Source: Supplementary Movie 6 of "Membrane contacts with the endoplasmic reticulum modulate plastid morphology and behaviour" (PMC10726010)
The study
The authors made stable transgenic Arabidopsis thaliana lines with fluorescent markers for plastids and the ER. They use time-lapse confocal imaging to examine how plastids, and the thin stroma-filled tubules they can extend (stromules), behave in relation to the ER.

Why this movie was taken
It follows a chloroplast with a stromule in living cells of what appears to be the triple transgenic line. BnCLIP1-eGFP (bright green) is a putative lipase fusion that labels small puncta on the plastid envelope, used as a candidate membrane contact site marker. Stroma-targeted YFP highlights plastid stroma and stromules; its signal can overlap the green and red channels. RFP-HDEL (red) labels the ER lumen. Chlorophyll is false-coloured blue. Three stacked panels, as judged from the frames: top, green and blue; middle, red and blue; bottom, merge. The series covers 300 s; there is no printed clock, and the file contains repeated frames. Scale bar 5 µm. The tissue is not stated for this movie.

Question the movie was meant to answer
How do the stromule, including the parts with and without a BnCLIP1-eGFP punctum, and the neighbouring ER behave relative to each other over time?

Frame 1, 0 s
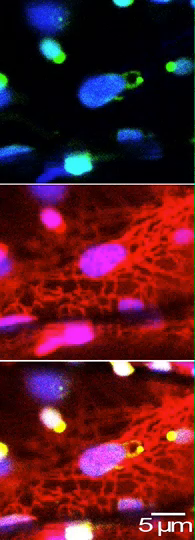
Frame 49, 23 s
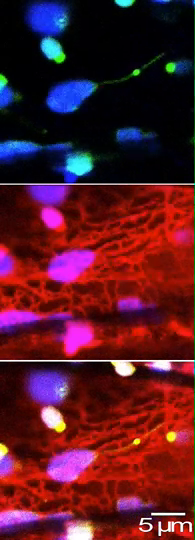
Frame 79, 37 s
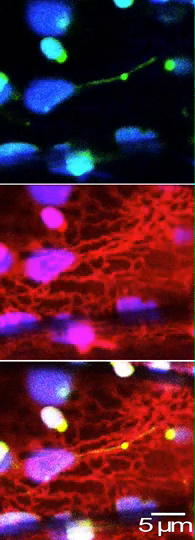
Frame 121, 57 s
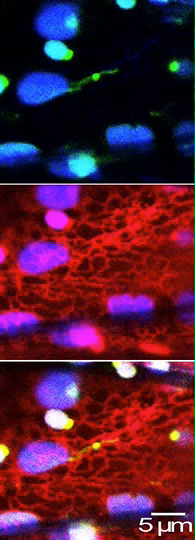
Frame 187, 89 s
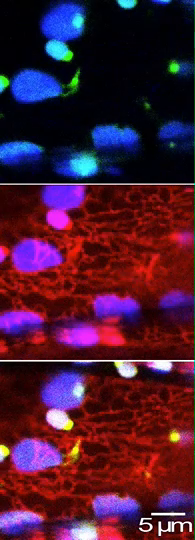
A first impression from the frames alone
The proximal stromule may be a hairpin: two limbs that zip into one strand when pulled and reopen into a loop when slack. The frames show a loop with two limbs at 0 s and two limbs converging on the punctum at 8-17 s. A single thin strand follows at 23-43 s, while the stromule is long and stretched. The base forks again at 51-77 s, a two-limbed triangle is clear at 86-94 s, and a nearly closed ring appears at 103-111 s. The two-limb form returns each time the stromule shortens, which suggests the second limb was not lost but lay against the first under tension. The puncta would then sit near where the limbs meet. This differs from the usual picture of a stromule as one blind-ended tubule. If the ring is a true fusion, stroma has two routes to the punctum. Alternatives are a flattened sheet whose edges are brighter, two stromules held together at the punctum, or a tubule folding over itself in projection.

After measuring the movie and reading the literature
Plastid tubule looped, stretched, then looped again
In one plastid, a thin tubule began as an open loop, became a single strand when stretched and formed a fork and loop again as it shortened, but the movie cannot tell a hidden second tube from a sliding branch or a tubule that simply curls.

The hairpin is not established. The tests that would settle it, a z-stack or bleaching one limb, cannot be run on this movie, and the one that could be run came out against it: when fully stretched, the strand carries 0.76-1.04 times the signal of the tubule beyond the punctum in all 9 measurable images at 20-46 s, at similar width. I do not treat this as a refutation, because the plainly forked base already summed to only about 1.0-1.6 times that tubule; two thin limbs could pass for one.

What is seen is one sequence in one stromule. Two limbs appear between plastid and punctum in 8 of 8 images at 0-20 s, in 0 of 9 at 23-46 s and in 0 of 3 at 49-55 s. They return in 12 of 14 images at 57-95 s, but in most of these only a few sections show them; the fork is clear in just 4, at 86-95 s, and absent in two at 66-69 s. A closed hole follows in 17 of 21 usable images at 98-169 s. The first reader's "each time the stromule shortens" is too strong: after the second extension, 1 of 35 images has even a small hole, although the punctum is then mostly too close to the plastid to test well.

The forms suggest two geometries. Early, both limbs reach the plastid, one tip passes the punctum, and the fork shrinks to the base as the punctum is carried away. A branched base with a sliding junction would do this; sliding is inferred. Late, an arc curls up beside the punctum, then straightens at 172-195 s into a plain tubule, leaving the punctum beside the plastid, so it was not a permanent ring. A perforated or flattened base also fits the weak middle period.

Of three other movies opened, one shows a strand becoming a ring on retraction, in one stromule, with another stroma marker. Its topology is unresolved and I claim no general rule.

The source paper prints these shapes in Figures 5 and 1E and speaks of hooks and contortions, without naming or measuring loops in the passages read. The nearest outside paper opened, PMC5815851, reports a stromule looped onto its plastid after actin disruption. What remains new is following one untreated stromule from loop to strand and back. Cause, tension and luminal continuity are untested.

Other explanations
1. Persistent hairpin zipping under tension (first reader), about 15%. For: 8 of 8 forked, 0 of 12 forked when long, 12 of 14 at least partly forked again. Against: no doubling or widening when fully stretched; late arc opens into a free tubule; no loop after the second extension. Why not excluded: the resolved fork itself summed to only about 1.0-1.6 times distal at mid-fork in tp3-6, so two thin limbs might pass for one.
2. Two separate stromules side by side, one bearing the punctum, about 10%. For: at tp2 the lower limb ends at the punctum; punctum and tubule look separate at 178-195 s. Against: no doubling.
3. Flattened or perforated base with bright edges, about 15%. For: at 60-66 s the base has 2.5-3 times distal signal with few resolved limbs, and the tp29-30 hole is not near background. Against: near-empty 1 µm hole at tp0-2.
4. Noise or compression: unlikely, 8 successive images agree after averaging repeats. Blur of the strand or crossing in depth cannot be excluded.

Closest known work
Nearest outside paper: PMC5815851 (opened). A supplementary legend marks a stromule "in a loop attached to the plastid body" after cytochalasin D, and kinks and branches are shown. Same: a loop on the plastid body. Differs: drug-treated, not a loop-strand-loop sequence.
PMC5995270 (opened): two stromules from one plastid, retraction, re-extension and branching; no loop in the passages read.
PMC11094753 (opened): stromules extend, branch, kink and retract in seconds to minutes.
PMC4719081 (opened): review; loops and lobes of non-green plastids.
PMC3091094 (branching with the ER) could not be opened; Gunning 2005 is known here by title only.
Left as new: one untreated stromule followed through loop, single strand and fork/loop again. No zipping hairpin was found in 8 searches.

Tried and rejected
- Signal doubling as a decisive test: against the hairpin, but with limited power.
- The fork "returning each time": narrowed to one return; not seen at 49-55 s nor after the second extension.
- Video_2 loop length and signal: noisy, contaminated by plastid edges, and conserved signal fits coil and hairpin alike.
- Two-Gaussian limb signals at tp7 (194+159) exceed direct integration near the fork, so not relied on.
- ER threading the hole: by eye only, with YFP bleed.
- tp64-70 two-peaked sections are probably the punctum beside the separate tubule, not limbs; not counted as forks.

